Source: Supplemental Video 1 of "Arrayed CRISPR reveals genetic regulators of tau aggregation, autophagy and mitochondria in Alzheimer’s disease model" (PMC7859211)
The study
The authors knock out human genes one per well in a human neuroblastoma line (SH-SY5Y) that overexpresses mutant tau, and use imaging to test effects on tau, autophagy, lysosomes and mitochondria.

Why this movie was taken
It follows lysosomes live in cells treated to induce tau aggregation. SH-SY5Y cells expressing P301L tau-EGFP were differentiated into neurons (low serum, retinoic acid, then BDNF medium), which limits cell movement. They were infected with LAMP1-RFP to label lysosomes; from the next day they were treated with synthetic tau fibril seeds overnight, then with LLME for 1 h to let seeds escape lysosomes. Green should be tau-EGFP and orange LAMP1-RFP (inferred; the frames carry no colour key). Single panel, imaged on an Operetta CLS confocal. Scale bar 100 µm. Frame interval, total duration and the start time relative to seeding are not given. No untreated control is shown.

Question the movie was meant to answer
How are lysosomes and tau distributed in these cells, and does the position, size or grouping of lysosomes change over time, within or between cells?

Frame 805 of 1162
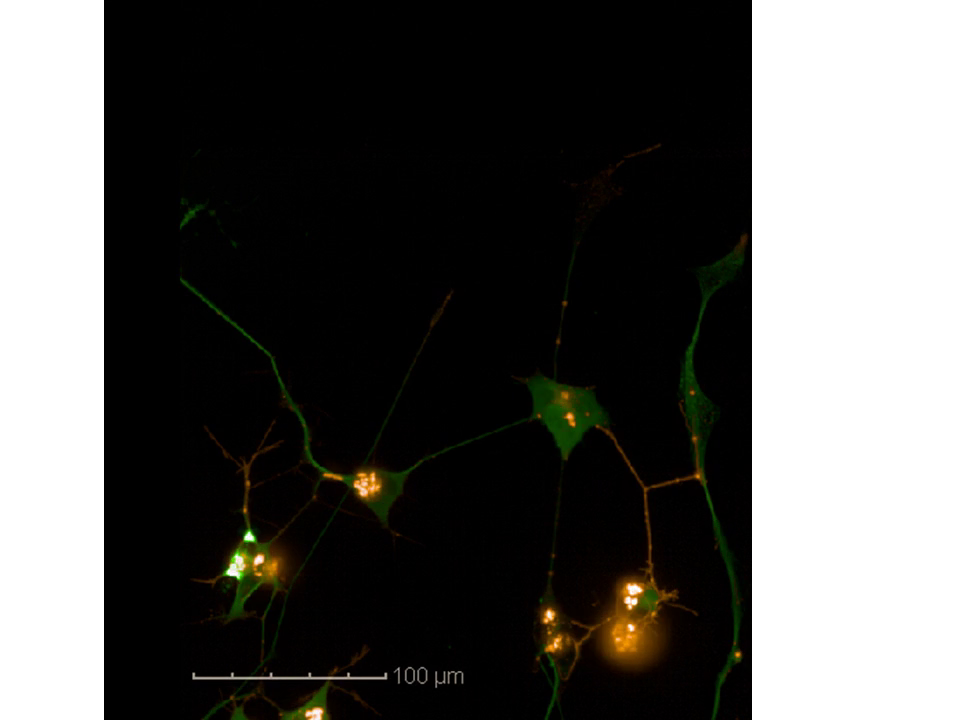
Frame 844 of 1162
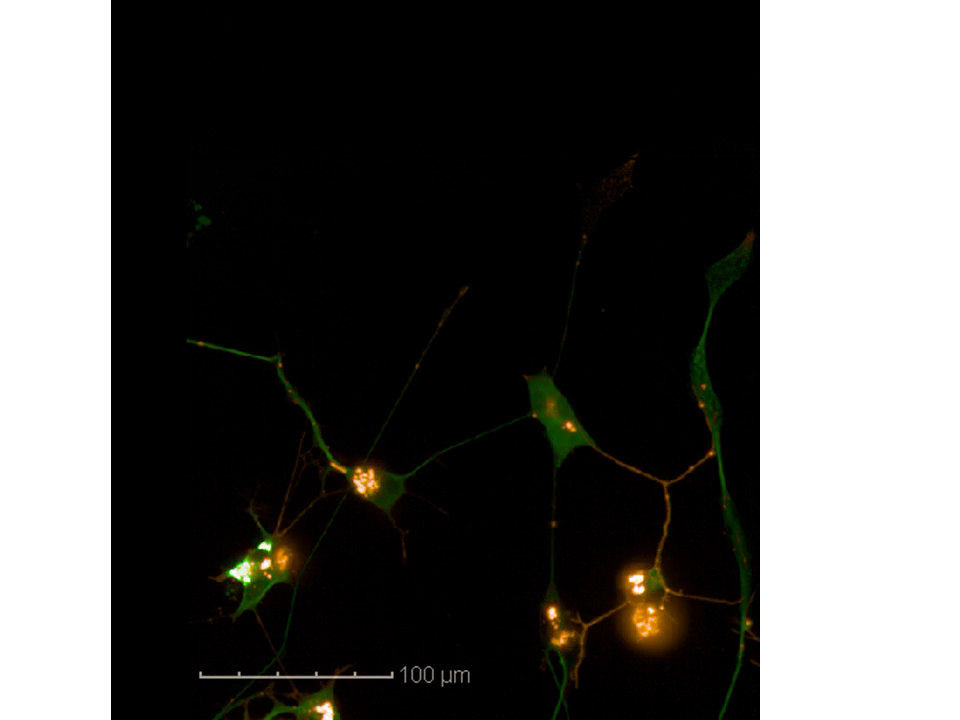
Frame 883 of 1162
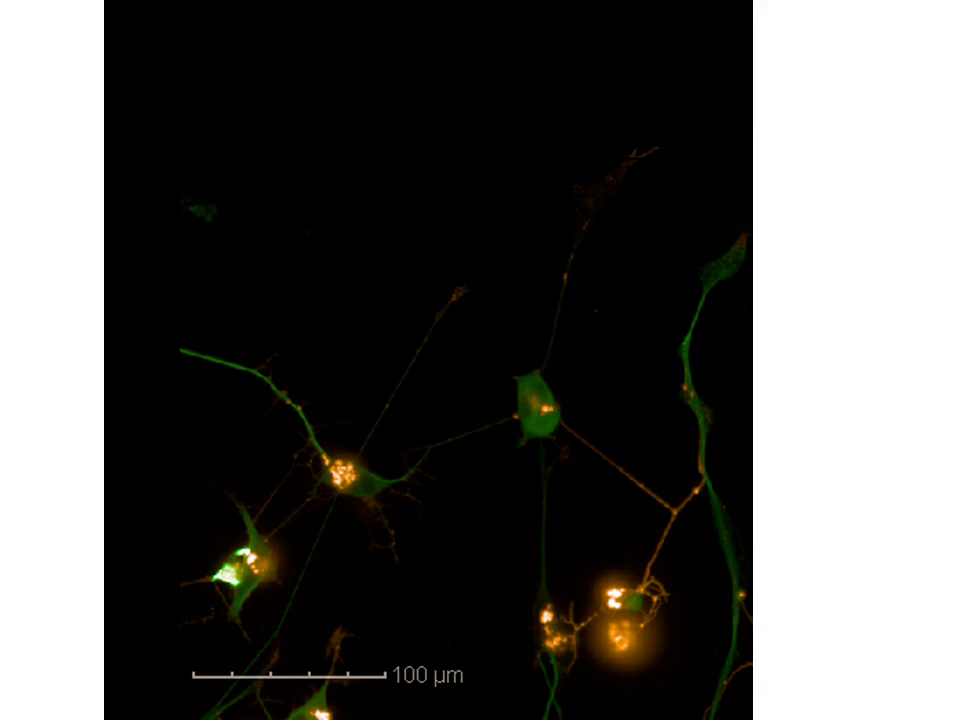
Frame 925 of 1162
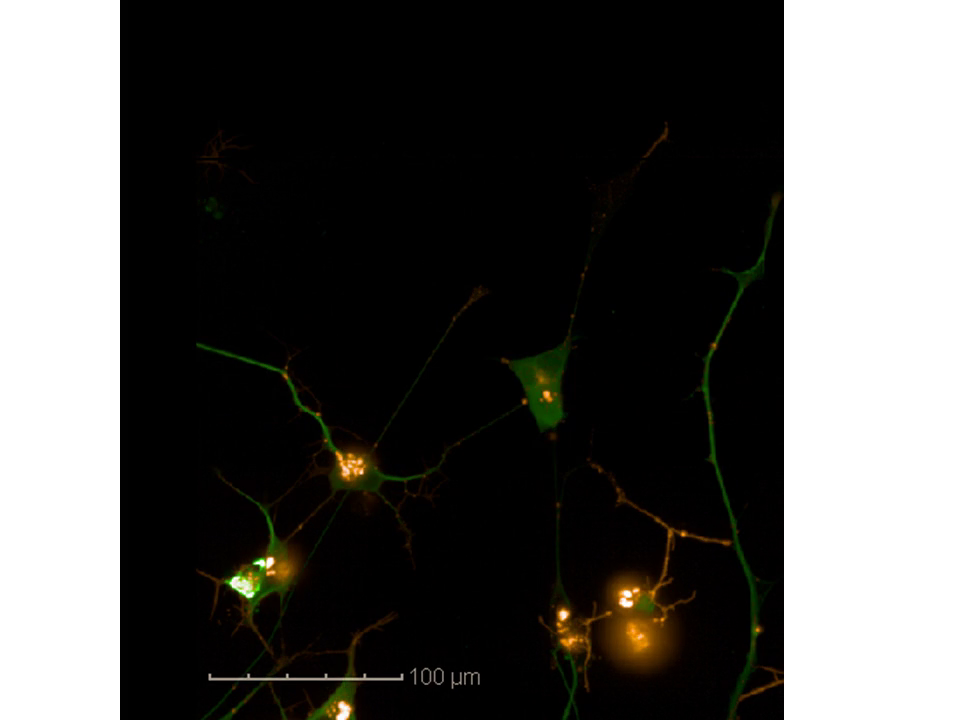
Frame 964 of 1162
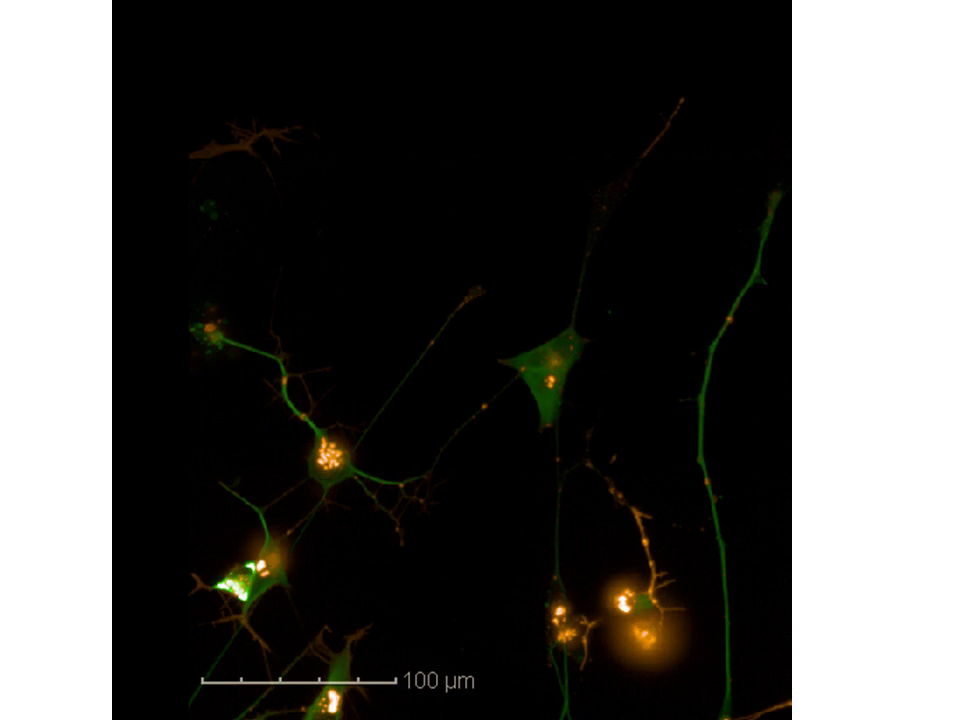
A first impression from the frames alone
A LAMP1 punctum may leave the spindle-shaped cell and travel along a cell-to-cell link toward the central soma. Frames: a LAMP1 punctum sits where the link joins the spindle-shaped soma from about 770 to 925. At 964 a punctum lies out on the link, and in later stills one lies progressively nearer the central cell. Another punctum is at the soma end again at 1123. The link began as a thick tau-filled strand between two nearly continuous somata (403 to 545), then thinned as they separated. Known: tunnelling-nanotube-like bridges can carry lysosomes in other cultured cells. Inference: if the link is an open bridge, this is the best candidate here for a lysosome moving between cells. If it is the central cell's own neurite, or two touching neurites, the motion is ordinary transport. Arrival and cytoplasmic continuity are not shown.

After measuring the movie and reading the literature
Lysosome spot on a thread between two cells
In one thread joining two cells, a bright lysosome spot lies progressively nearer the central cell in three consecutive stills, but a nearby thread gives similar chance tracks, and neither the spot's identity, its cell of origin nor its arrival is shown.

Transfer of a lysosome between these cells is not shown. The tests it needs (cell-of-origin label, cytoplasmic continuity, arrival) are absent; arrivals seen are 0 of 1. The case is one thread and one candidate spot in one movie, and the movie has only 29 distinct images.

What is seen: a LAMP1 spot sits at the spindle cell's rim from about 703. A mid-thread spot is then 83, 72 and 63 um from the central soma in three consecutive stills, 983 to 1063, with near-constant brightness; the rim spot at 943 was 95 um away.

What goes against a single journey: the same kind of one-way sequence can be assembled on a neighbouring neurite in 8 of 9 three-still windows. That neurite has more and weaker spots, so it is a lenient control, but order alone is not evidence. A second spot stays at the joint at 983. At 1103 the mid-thread spot is gone and the joint spot is brighter, so a return is equally possible. A spot lay in the central neurite before any arrival could be claimed. One spot throughout is about even odds.

Where the spot started is also unresolved: raw tau places the joint spot just inside the spindle cell's edge in 5 of 7 stills, whereas a bleed-corrected but outward-biased measure places it outside in 6 of 8.

What the thread is: late on, a tau-rich shaft from the central soma ends at a branched kink and continues as a thin thread. Corrected tau in the distal thread falls from 41.6 at 703 to 4.1 at 1063, while the proximal shaft stays at 28-53. A green process already ran out from beneath the spindle cell before the bridge formed. Inference: the central cell's neurite tip stuck to a migrating neighbour and stretched, and its lysosomes move within it. Overlapping somata and similar filopodial colour leave ownership open.

The source paper uses this movie to say lysosome dynamics occur 'unexpectedly, between cells'; Figures 1, 3 and 4 add no track or test. The nearest opened paper, PMC8291706, shows lysosome transfer with origin labels; ordinary two-way lysosome transport in SH-SY5Y neurites is in PMC5222795. Nothing new is established. The useful outcome is a caution: this link does not demonstrate lysosomes moving between cells.

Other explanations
Thread and transfer:
1. Two touching processes, with the spot in the spindle cell's process, not crossing (about 0.2). For: raw-edge position, similar filopodia. Against: late continuity with the central shaft.
2. Open bridge with true transfer (about 0.05). For: reported in related cell models. Against: 0 arrivals, no continuity test, branched neurite-like shaft; loss of distal tau fits poorly with a freely open tau-filled bridge but does not rule out a tube.
3. Other, such as a surface bead or debris (about 0.15). A bead simply left on the substrate is unlikely: the spot moves about 19 um between 983 and 1063 in camera coordinates (positions), although the thread swings too.

Identity:
4. Different spots in successive stills (about 0.5). For: control gives apparent tracks in 8 of 9 windows; a second joint spot at 983. Against: one clear bright spot, near-constant brightness in three stills.

Division bridge: unlikely. Two somata with their own processes are already separate in the first still; an earlier division is not seen.

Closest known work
Nearest: PMC8291706 (opened): lysosome transfer both ways between CAD and HeLa cells shown with species-specific LAMP1 antibodies after synuclein fibrils. Same idea; here there are no origin labels and no shown transfer.
Ordinary explanation: PMC5222795 (opened, passages): stationary, anterograde and retrograde lysosome transport in neurites of differentiated SH-SY5Y.
PMC7859211 (source, opened): between-cell lysosome dynamics stated from this movie.
PMC5322400 (opened, passages): nanotubes in SH-SY5Y carry synuclein and membrane.
PMC5096005 (opened, passages): tau in nanotubes, defined by actin without tubulin.
PMC7721367 (opened, passages): contact-dependent tau aggregate spread.
PMC3164368 (search result only): lysosome exchange in endothelial cells.
Left as new: nothing established; only an unproven instance, plus the falling tau signal in one stretched thread.

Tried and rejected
Repeated frames as time points (only 29 stills). Crop drift as the cause (registered to the field dot). Raw green as tau (bleed corrected). Arrival at 1103 (a spot was already there). Colour ratio for thread ownership (not decisive). Soma-edge test for spot location (raw and corrected versions disagree). One-way sequence as proof of one spot (control 8 of 9 windows).

